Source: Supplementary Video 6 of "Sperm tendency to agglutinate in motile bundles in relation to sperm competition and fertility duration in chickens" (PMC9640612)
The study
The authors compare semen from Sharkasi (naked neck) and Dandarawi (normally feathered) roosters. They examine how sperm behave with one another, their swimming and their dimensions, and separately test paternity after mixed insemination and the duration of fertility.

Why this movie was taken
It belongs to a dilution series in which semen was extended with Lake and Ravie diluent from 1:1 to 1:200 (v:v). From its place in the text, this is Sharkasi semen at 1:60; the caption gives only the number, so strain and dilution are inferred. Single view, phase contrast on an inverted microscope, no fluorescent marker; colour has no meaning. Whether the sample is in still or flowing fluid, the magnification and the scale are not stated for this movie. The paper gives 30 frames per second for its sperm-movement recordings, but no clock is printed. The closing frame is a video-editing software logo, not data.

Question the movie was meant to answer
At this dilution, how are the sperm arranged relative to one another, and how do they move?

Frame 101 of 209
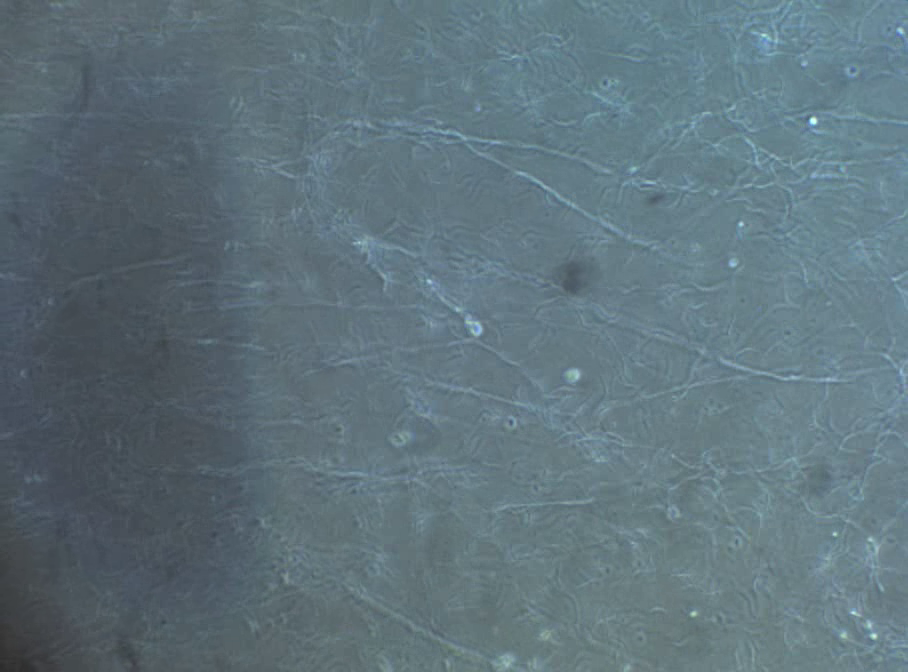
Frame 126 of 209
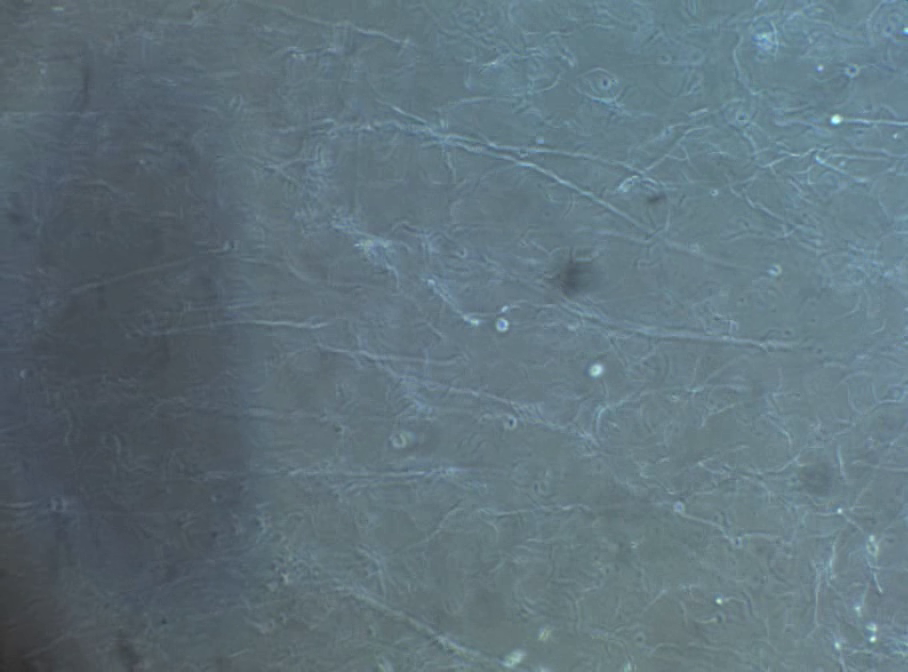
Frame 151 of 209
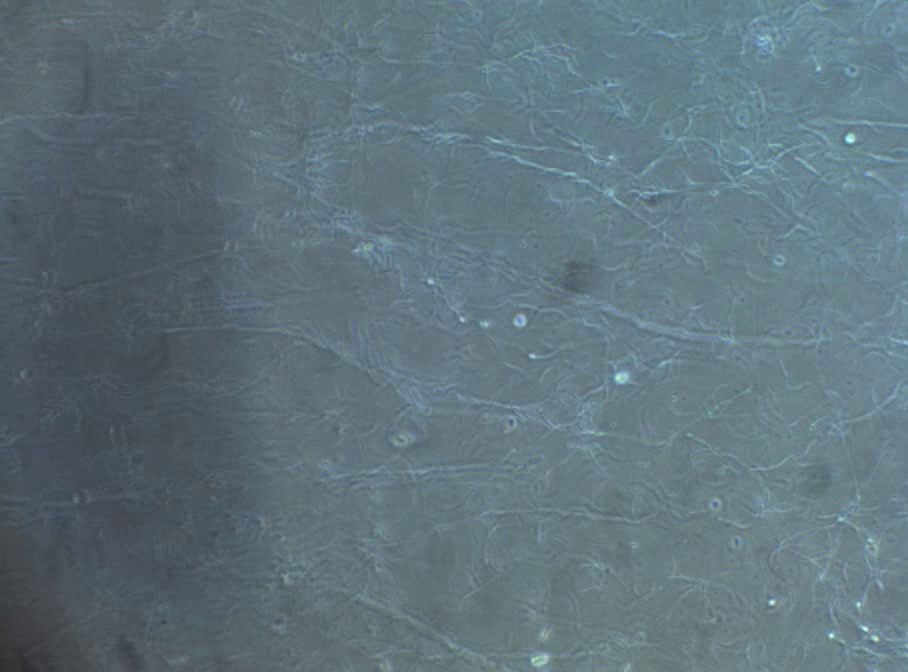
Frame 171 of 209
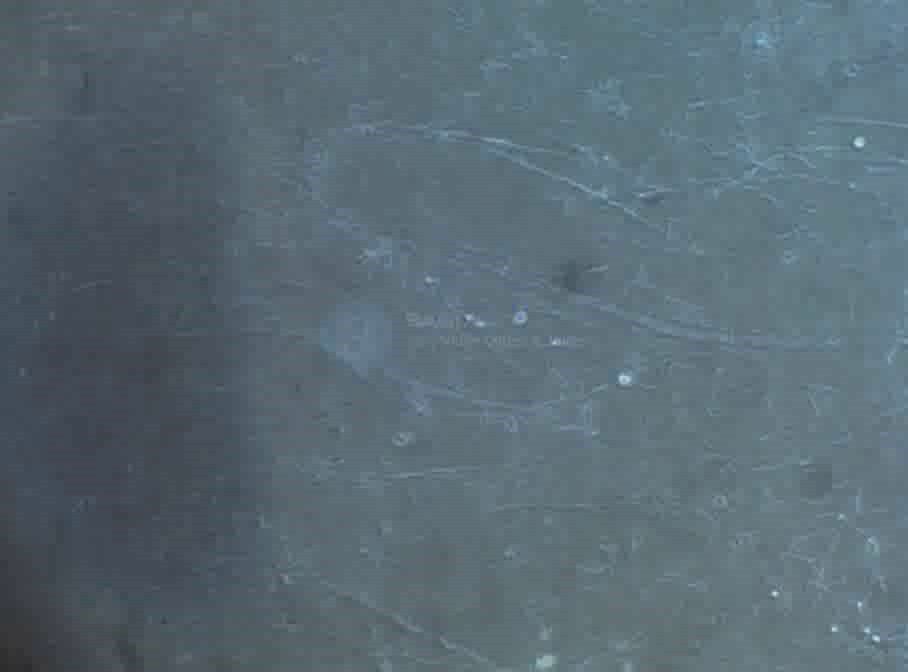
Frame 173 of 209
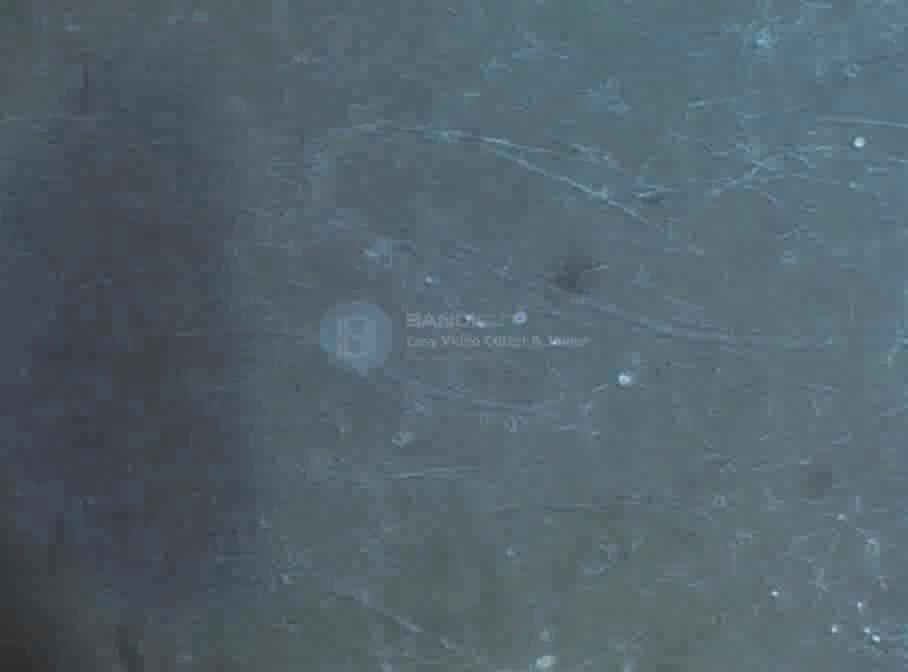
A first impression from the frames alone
A rear bundle lengthens, overtakes a slower bundle and joins it end to end. Seen: in the close-ups a short, nearly straight strand keeps its orientation and creeps forward from about frames 26-101. A second strand behind it is short near frame 101, is much longer by frames 123-129 with its front moved forward faster than the leading strand, and the two read as one cord by frames 145-151. Two strands in the same neighbourhood moving at different rates is hard to explain by uniform drift. Inference: long cables may grow by tail-to-front capture as well as by side-by-side zipping. Apparent growth could also come from cells entering focus.

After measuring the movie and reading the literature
Two sperm strands overlap, then close sideways
In one event in one movie, a strand of rooster sperm becomes visibly longer at both ends, comes to lie beside the tail of the strand ahead, and the overlapping ends then appear as one bent cord; whether they really stick together is untested.

What cannot be tested comes first. This is one event in one unscaled movie, with one focal plane and no labels, so whether the threads stick together is unknown, and no second join was measured.

Sharkasi rooster sperm form motile threads. The question was whether a rear thread grows, overtakes a slower one and captures its tail end to end.

The rear thread does become visibly longer: median length rises from 45 px at frames 90-94 to 135 px at 113-117, and the detector that fires on 97% of strand pixels fires on 3-10% of empty bands. But it lengthens at both ends. The rear end moves backward at about 2 px per frame at every threshold, while the front's speed falls from 2.1 to 0.7 px per frame as the threshold rises. At the higher thresholds the front is no faster than drifting bodies, so the claim of two rates that drift cannot explain is not secured. New cells and a pre-existing tail coming into focus cannot be told apart; sharpness of the shaded strip is steady, but that of the wider region is not.

The leading thread does not keep its orientation; it swings by more than 20 degrees between frames 90 and 135.

The joining is visible but not tip to tail. In 14 of 14 frames from 124 to 137, the rear front and leading tail lie side by side, 20-26 px apart. They converge over 138-141, and a single ridge follows in 16 of 17 frames to 158 (pictures), after which the file freezes. Against a firm join, that final ridge is weaker than the rear ridge was just before, it drops below threshold in places, and an earlier near-alignment at 117-119 came apart again. Superposition therefore stays open.

The best reading is ordinary sideways coalescence of overlapping threads: the geometry is likely, the adhesion about even. End-to-end capture is not supported.

The source paper says bundles grow in length and diameter and attach to one another; its three figures of bundles show no time course. The nearest paper opened, PMC9338266, says long threads catch single sperm and shorter bundles and illustrates two threads connecting. What is left as new is only the overlap geometry and timing of one apparent join. Junctions are visible by eye in 2 of 5 other movies, unmeasured. Repeated joins with depth information and labelled cells would be needed.

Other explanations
(1) More of an existing cord comes into focus.
For: the rear end 'retreats' at 2 px/frame while texture inside moves forward; the strand crosses the edge of the shaded zone; front speed depends on threshold; region sharpness varies (4.67 to 3.74).
Against: sharpness in the shaded strip is steady (2.5-2.8); growth is progressive. About 0.45 as a contributor to lengthening; 0.05 for the closure.

(2) Superposition without adhesion.
For: no depth; the earlier near-alignment came apart; the final ridge is weaker, not stronger.
Against: a single ridge in 16 of 17 final frames. About 0.35.

(3) Tip-to-tail capture, the first reader's proposal.
For: the final picture reads as one cord.
Against: ends lay 20-26 px apart side by side in 14 of 14 frames before closure. About 0.1.

(4) Passive drift.
For: nearby bodies drift the same way at 0.8-1 px/frame, up to 1.5; the leading tail and, at thresholds 12-14, the rear front are within that range.
Against: the rear strand's two ends move oppositely. About 0.1 as sole cause; probably contributes.

(5) Compression artefact.
For: block compression is visible and sharpness falls late.
Against: null bands 3-10% against 97% on the strand. About 0.02.

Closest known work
Nearest: PMC9338266 (opened in part), the same group and the same Sharkasi sperm. Same: bundles grow in length and thickness as lonesome sperm are recruited; long threads 'catch other single sperm and shorter bundles'; Fig 2A caption gives 'the connection between two threads'. Its videos and figures were not viewed. Left as new: only the geometry and timing of one apparent join (overlap of 20-26 px offset, closing within about 4 frames), which the passages read do not give.
PMC9640612 (opened): the source; growth and attachment in general terms.
PMC4123693 (opened in part): Peromyscus sperm adhere into compact groups. Differs: not threads; strand-to-strand joining not described in the passages read.
PMC5466690 and PMC9535079 (not opened; search text only): bovine sperm form dynamic clusters in viscoelastic fluid. PMC9591104 (not opened; search text only): bull sperm bundle formation.

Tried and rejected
A fixed-band kymograph was unreliable because the strands swing vertically; a path-following ridge tracker replaced it. Its tail of the leading strand after frame 98 was too noisy to use (CI -1.9 to 1.0 and -0.9 to 2.3). Drift could not be subtracted: no free body follows the same path. A join at 117-119 was rejected because two ridges are back by 124. 'Rear front faster than the fluid' was dropped because it fails at thresholds 12-14. Transfer across the joint and joins in other movies were not measured.

